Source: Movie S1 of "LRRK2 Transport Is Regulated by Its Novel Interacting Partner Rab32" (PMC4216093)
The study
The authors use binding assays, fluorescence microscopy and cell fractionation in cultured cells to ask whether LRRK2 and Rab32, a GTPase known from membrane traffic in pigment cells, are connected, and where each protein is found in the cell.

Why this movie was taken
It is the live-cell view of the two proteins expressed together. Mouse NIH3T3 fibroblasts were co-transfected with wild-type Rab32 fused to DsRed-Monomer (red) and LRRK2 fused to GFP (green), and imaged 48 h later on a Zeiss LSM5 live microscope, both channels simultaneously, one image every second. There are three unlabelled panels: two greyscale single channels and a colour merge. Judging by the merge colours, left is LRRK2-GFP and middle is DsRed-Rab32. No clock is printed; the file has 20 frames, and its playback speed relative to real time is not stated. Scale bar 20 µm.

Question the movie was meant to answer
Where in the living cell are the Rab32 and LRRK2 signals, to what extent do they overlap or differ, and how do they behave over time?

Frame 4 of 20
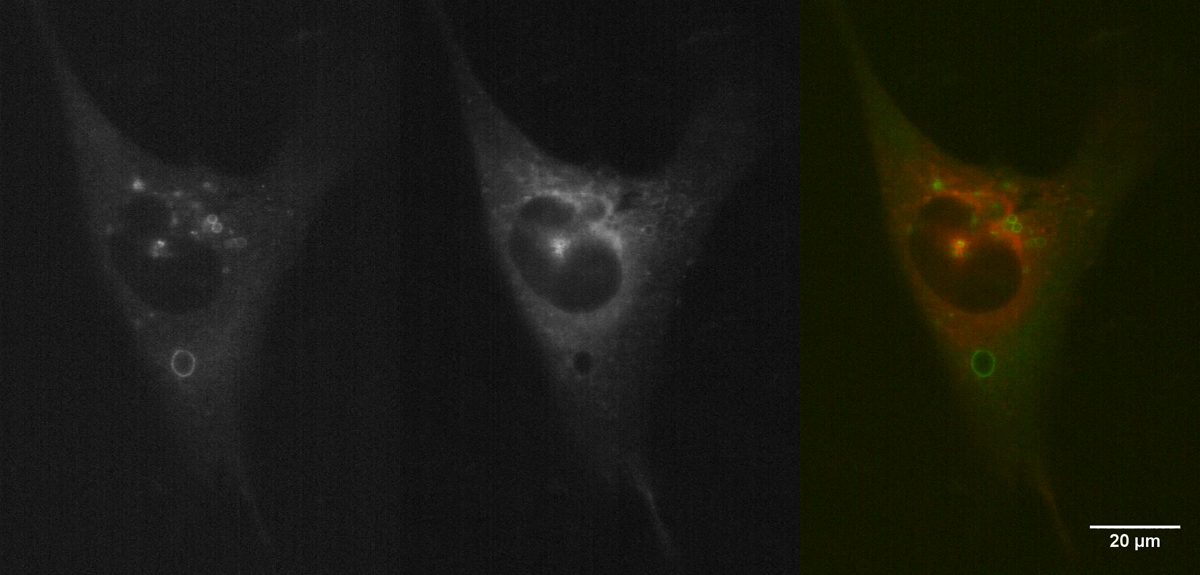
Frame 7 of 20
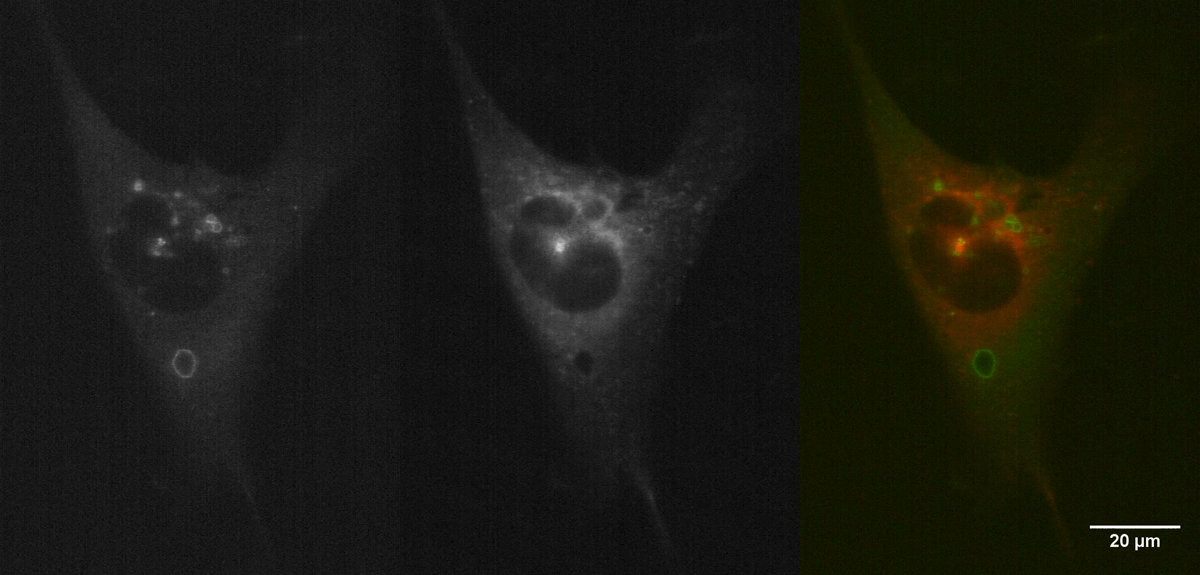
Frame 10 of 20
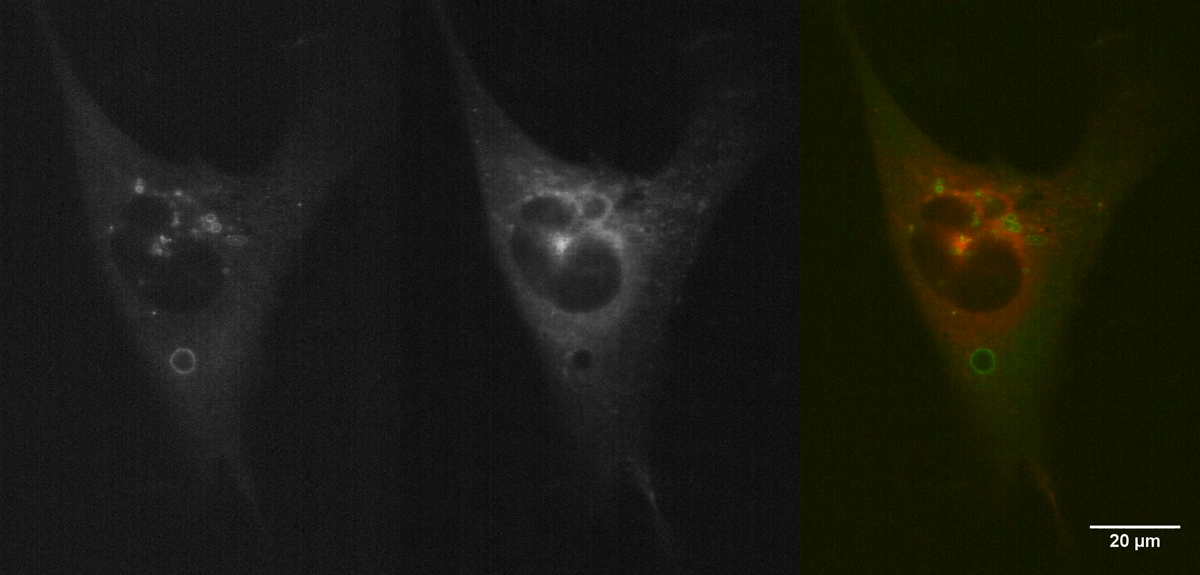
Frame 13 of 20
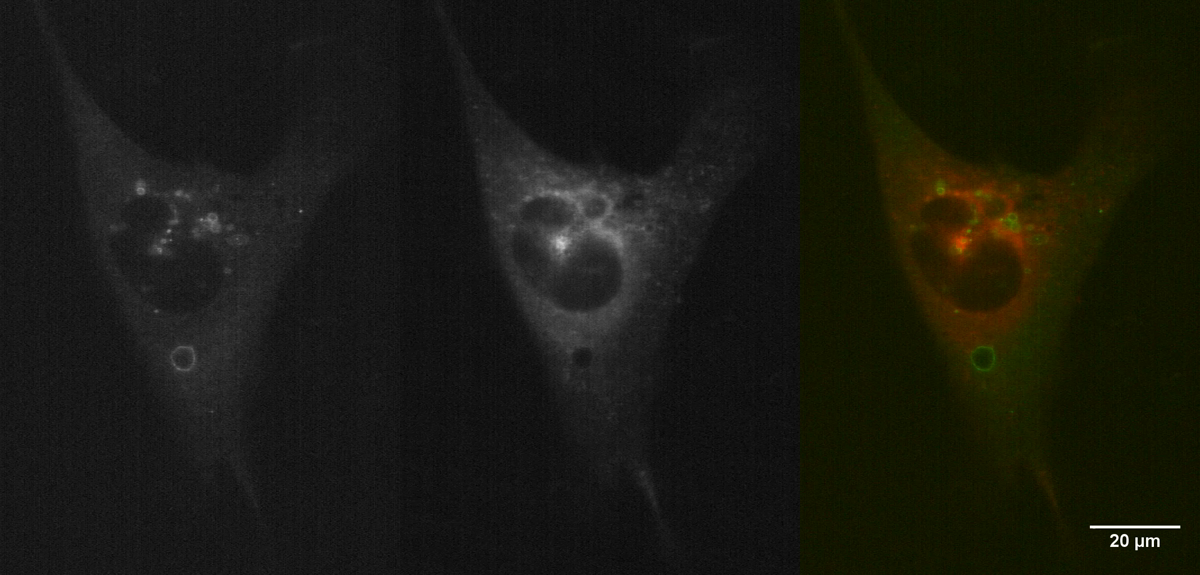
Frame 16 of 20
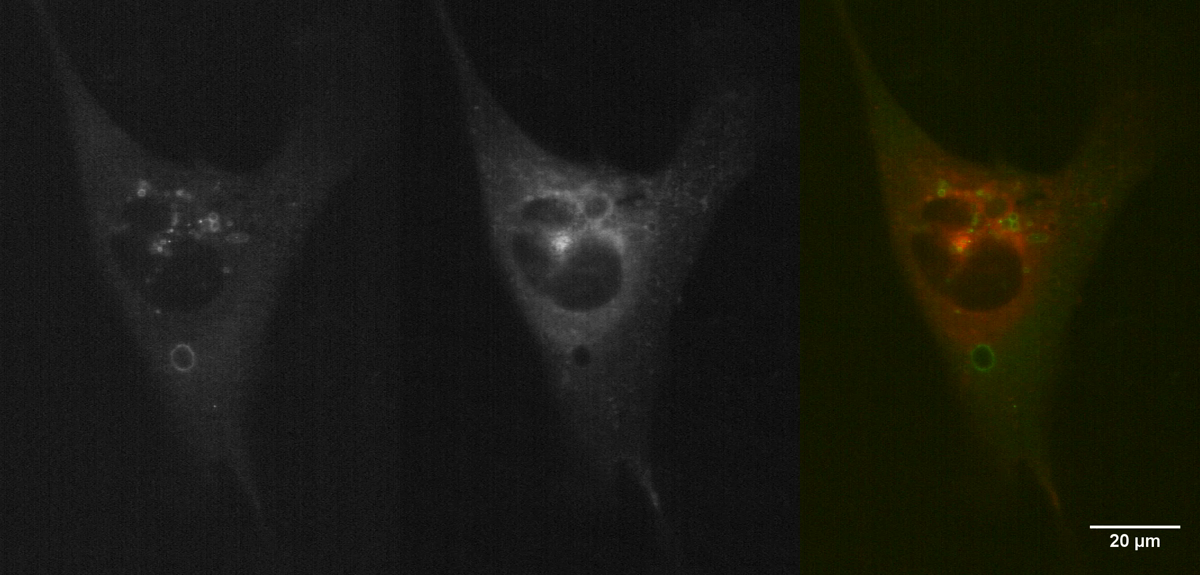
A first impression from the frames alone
An LRRK2 spot and a Rab32 patch travel outward together, part briefly, and are found together again. Seen: the two signals shift outward together for about 4 µm through frame 10, then stall. LRRK2 lies clearly off the Rab32 patch in frames 13 and 16 and close again later. Inference: repeated reunion suggests tethered membranes or two domains of one carrier more than chance crossing. This would be a contact-like relationship, which a static overlap score would miss. At one image per second, identity is not secure, and different LRRK2 vesicles could visit one Rab32 patch.

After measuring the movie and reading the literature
LRRK2 dot keeps near a moving Rab32 patch
In one fibroblast, a dot of the Parkinson's kinase LRRK2 and a patch of the small GTPase Rab32 shift outward together by about 4 µm and stay close in all but one of 19 frames, with a single apparent parting and return whose identity is not secure.

The test that would prove a tether cannot be run here: images come once a second, so the dot's identity is inferred, and this is one pair in one cell. The strictest time test available did not support frame-by-frame coupling.

LRRK2 is a kinase that works on membranes, and Rab32 is one of the GTPases that can bind it. Near the base of the broad process, a compact LRRK2 dot and an irregular Rab32 patch follow the same route. From frame 2 to 10 they shift outward by 4.3 and 5.2 µm, then both stall. Drift explains only about 0.3 µm. The dot is at the patch edge in 18 of 19 frames. Red signal there exceeds every translated copy of the track, and bleed-through is too small to cause it.

Three measurements go the other way. Single steps hardly correlate (0.17-0.20). When the track is shifted in time with its order kept, true timing ranks first of nine, practically tied, in the moving phase and second of eleven in the stall. The return into frame 17 needs a 2.56 µm step, nearly twice any other.

The first reader's two separations shrink to one. Frame 13 is an edge position. In frame 16 the dot is 2.5 µm from the patch centre and 1.6 µm from its edge; in frame 17 a dot is 0.36 µm from the centre. No other LRRK2 spot lies within 2.5 µm in frames 6-20, but one did in frame 5, and a stranger is expected at that distance in 7% of frames.

From frame 4 Rab32 lies on the outer side of the dot in 17 of 17 frames, though not in frames 2 and 3. Panel misalignment does not explain it. A small time offset between channels could contribute: the Methods describe two tracks, and lag tests in other spots are mixed.

I favour a composite carrier or attached cluster (50%) over neighbours on one track (25%) and changing visitors (20%). Movie S2 shows lasting pairs, not a secure parting and return; the authors' moving arrow there marks signal too dim to test.

The paper already reports outward co-transport and 'sorting events' from these movies, and Fig 3A probably marks this dot. Figs 3C, 4, 5 and S4 show no parting. What remains new is small: the distances, the mostly one-sided offset, and one uncertain return.

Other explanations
1. Separate organelles sharing a track or crowded at one place (about 25%). For: weak step correlation; circular time test not significant. Against: above all translated tracks over a 4 µm run.
2. More than one LRRK2 vesicle visiting one patch, at least around frame 16 (about 20%). For: 2.56 µm jump; a second spot beside the patch in frame 5. Local spot density is three times my cell-wide value: 0.0037 per µm², so a stranger is expected within 1.2 µm in 1.7% of frames and within 2.5 µm in 7.3% (cell-wide 0.6% and 2.4%). Against: no second spot within 2.5 µm in frames 6-20.
3. Time offset between channels as the full cause of the gap (about 4%). For: two-track recording; red at the LRRK2 position is higher one frame earlier than one frame later in 15 of 17 frames (16 of 17 before the frame 17 correction), a short track (4 frames) leans the same way and the pooled 38 other spots do so slightly. Against: another dot (11 frames) leans the opposite way; S2 peaks at zero lag; the patch is nearly still when the 2.5 µm gap appears.
4. Bleed-through, drift, misregistration or splicing (about 1%): tested, not supported.

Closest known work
Nearest: PMC4216093 (source; opened, passages): same cell, outward co-transport and 'sorting events'. Left as new: only the distances, the mostly one-sided offset, and one parting and return in one pair.
PMC10551901 (opened, passages): live mCherry-LRRK2 with GFP-Rab32 near the centrioles of melanoma cells; static co-localisation.
PMC6331118 (opened, passages): fixed cells, LRRK2, Rab32 and SNX6; no dynamics.
PMC12459091 (opened, passages): LRRK2-driven tubules give vesicles that travel and contact lysosomes; general kind similar, but lysosome damage and JIP4, no Rab32 passage found.
PMC7321188 (opened, passages): LRRK2-GFP puncta with rapid directed movement; no Rab32 in the passages.
Other search hits were seen as openings only; none described Rab32 and LRRK2 parting and rejoining.

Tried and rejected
Frame-by-frame coupling: random shuffles favoured it, circular shifts did not. Tight step-by-step co-movement: correlations 0.17-0.20. Frame 13 as a gap: the dot is within 0.2 µm of the patch edge. A steady outer-side offset from the start: reversed in frames 2 and 3. Drift: under 0.5 µm. Splicing: even frame differences. Bleed-through and misregistration do not explain the pair. Other LRRK2 spots: 17 of 38 outer-cytoplasm detections lie on high Rab32, so 21 of 38 do not; one dot followed for 11 frames has little Rab32 (1.2). A fixed channel lag: mixed results. The authors' white-arrow event in S2: too dim to track. My earlier statements that no other track shares the lag, and that the jump was 1.3-1.9 µm, were wrong and are corrected here.

